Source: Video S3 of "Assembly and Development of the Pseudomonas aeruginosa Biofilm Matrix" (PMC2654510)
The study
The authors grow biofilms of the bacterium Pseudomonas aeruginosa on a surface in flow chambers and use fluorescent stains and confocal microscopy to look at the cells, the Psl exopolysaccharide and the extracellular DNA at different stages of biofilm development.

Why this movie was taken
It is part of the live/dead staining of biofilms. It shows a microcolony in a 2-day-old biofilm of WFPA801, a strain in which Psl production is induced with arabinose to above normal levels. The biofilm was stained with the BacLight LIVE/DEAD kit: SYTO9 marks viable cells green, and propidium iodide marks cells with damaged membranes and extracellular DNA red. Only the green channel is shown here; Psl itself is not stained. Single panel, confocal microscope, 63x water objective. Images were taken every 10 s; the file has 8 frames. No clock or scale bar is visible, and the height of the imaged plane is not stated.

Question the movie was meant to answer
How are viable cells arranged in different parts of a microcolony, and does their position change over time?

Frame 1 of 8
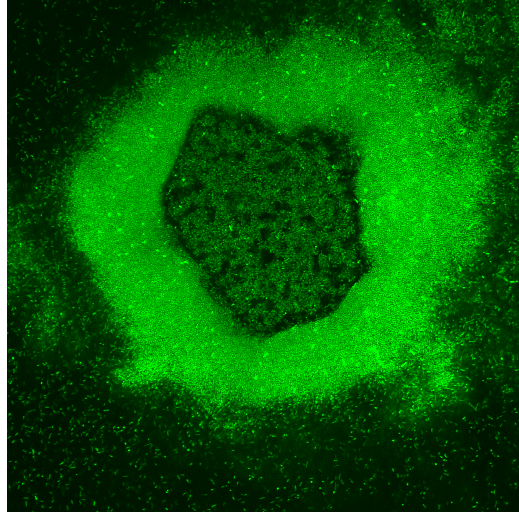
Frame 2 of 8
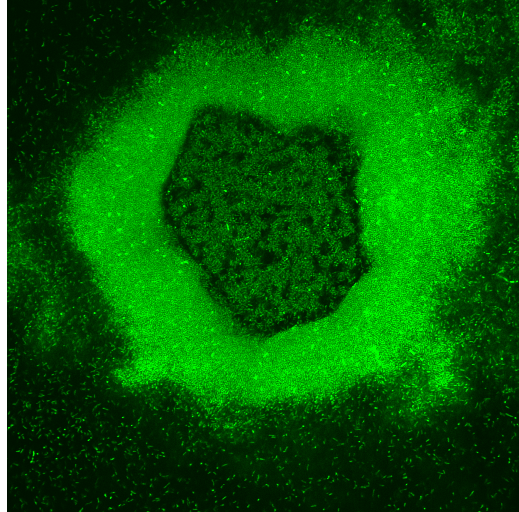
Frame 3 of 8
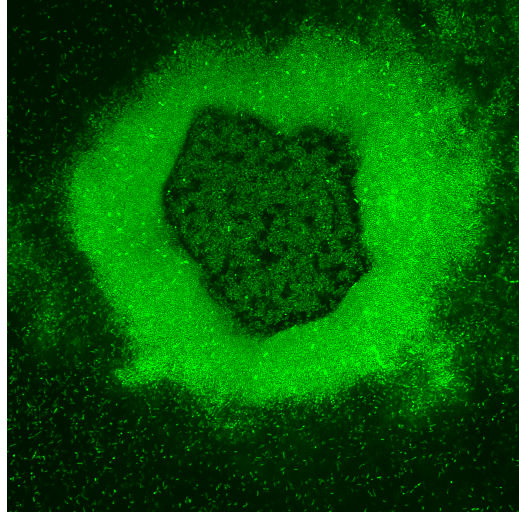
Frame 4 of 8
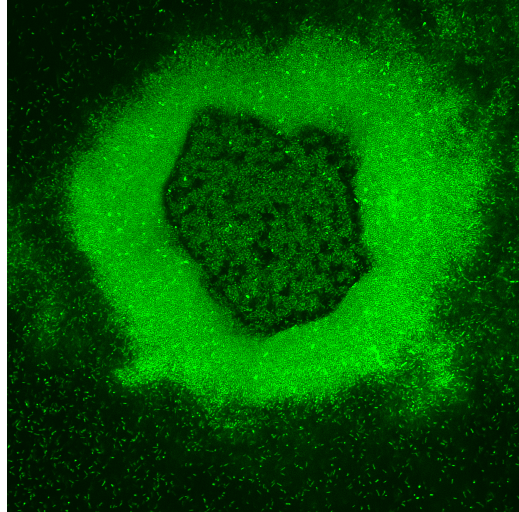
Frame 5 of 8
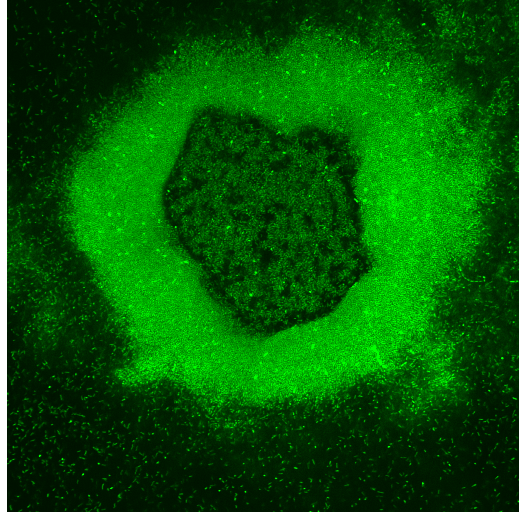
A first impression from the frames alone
Cell-free gaps outlast the mobile cells around them. Seen in frames: the fine pattern of dim SYTO9-stained rods in the cavity is largely replaced every 10 s, while many gaps of one to several cell sizes stay in place for about 70 s. Established: gaps among freely swimming or diffusing cells should close and reopen elsewhere within seconds. Inference: something not stained by SYTO9 keeps cells out, such as lumps of Psl, extracellular DNA, dead cells or vesicle-rich debris. The cavity would then be a porous, obstructed medium and not an empty void.

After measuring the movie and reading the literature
Lasting cell-free gaps among moving bacteria
In one hollowing bacterial microcolony the living cells rearrange within ten seconds, yet most of the small gaps between them (18 of 31 by a strict count) stay in place for over a minute; what fills them was not imaged, though the authors report dead cells and released DNA in such cavities.

Not tested, because the movie cannot: what the gaps contain (only the green channel is shown) and whether cells cross them between frames 10 s apart. A test for out-of-plane shadow was inconclusive. Everything below concerns one microcolony.

Before dispersal a P. aeruginosa microcolony hollows out: its centre loses Psl, many cells die, and others begin to move. In Video S3 the first reader saw dark gaps outlasting the cells around them. The pixels agree. Of 31 gaps in frame 1, 18 keep at least 30% of their area dark in every later frame; the same outlines at random places give 0.65 on average and never more than 4. Meanwhile fine texture in gap-free cavity correlates at only 0.15 after 10 s and 0.04 after 70 s, against 0.90 and 0.85 in the wall, and fluctuates about twice as much as the wall at equal brightness. Drift, repeated frames and bleaching are ruled out. Dark-pixel persistence holds over all thresholds tried, and pixels that close reopen in place more than neighbours (0.30 against 0.07).

Some results point the other way. Thirteen of 31 gaps fail the strict test and 5 close almost fully; the gap map decays slowly (r 0.84 to 0.71). A coarse pattern persists even outside gaps (r 0.56 at 70 s), and in Video S2 many cavity cells hardly move. So part of the effect may be crowding or slow cells and not obstacles.

The likeliest cause comes from the paper, not the movie: dead cells and eDNA 'filled up the void spaces inside microcolonies and surrounded the swimming cells'. Fig 6B shows red clumps in a WFPA801 cavity, but it is not recognisably this one, and the S3 legend says dead cells were stained but not shown. Psl is less likely, since the WFPA801 lower centre is Psl-poor.

The persistence could not be repeated: S2's cavity is about 9% cells and S1 is a z-stack. The nearest paper opened is the source itself. Other papers opened cover voids left by dispersal, swimmers in another species' biofilm, and cell lysis as a source of debris; in the passages read, none measures lasting gaps among mobile cells. What is left as new is modest: the persistence itself. The 'porous, obstructed cavity' remains an inference, to be settled by two-channel imaging at 1 s or faster.

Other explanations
1. Crowded, slow or partly stuck live cells with ordinary voids (about 27%). For: 3-8 px pattern in gap-free cavity holds at r 0.56 over 70 s; gap map decays slowly and 5 of 31 close; in S2 too, cavity cells keep r 0.69 at 10 s and 0.55 at 40 s in the fine band, so many 'swimming' cells barely move there. Against: fine texture here falls to 0.04; pixels reopen in place.
2. Shadow of something out of plane (about 10%). For: gap cores fluctuate as much as, or more than, a dimmed copy of the cavity would (neighbour covariance 8-11 against 3-12 predicted); not excluded. Against: contrast down to 0.4, changing outlines, separate small wobble.
3. Psl lumps (about 6%). For: this strain overproduces Psl; Fig 5C has an arrow on some central Psl, and the cidAB mutant has central Psl. Against: WFPA801 lower centre is Psl-poor in Figs 4B and 6A; S2 cavity Psl 31.6 vs wall 63.5.
4. Fixed pattern, drift, repeated frames or compression (about 2%). Against: a check checks, individual wobble in a check.

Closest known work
Nearest: PMC2654510 (source; opened). Same cavity type, strain and stain; dead cells and eDNA fill voids around swimmers. Differs: static images. Left as new: only the measured persistence of gaps over 70 s in one microcolony.
PMC10746223 (opened, passages): dispersion leaves central voids; scored as bagel-like hollowing in brightfield, no obstacles inside voids in the passages read.
PMC9273218 (opened, passages): Bacillus swimmers in S. aureus biofilm respond to local density and leave pores; other species, host cells are the obstacle.
PMC4834629 (opened, passages): explosive lysis releases eDNA and vesicles in PAO1 biofilm; a source of debris, but no gaps among mobile cells in the passages read.
PMC9243289 (opened; search words not found): depletion aggregation by P. aeruginosa polysaccharides, from its abstract; bears only on rival 1.
PMC8131026 (abstract only): holins and eDNA release.

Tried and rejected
Shadow-versus-void covariance test: inconclusive. Reading propidium iodide in the gaps by matching S3 to Fig 6B: outlines differ. S2 as a repeat: too sparse; its background box held saturated pixels and was dropped. First reader's 'lower and right inner wall': top-right is richest. Gap tracking covers only persistent gaps, so its small displacement is partly selected.

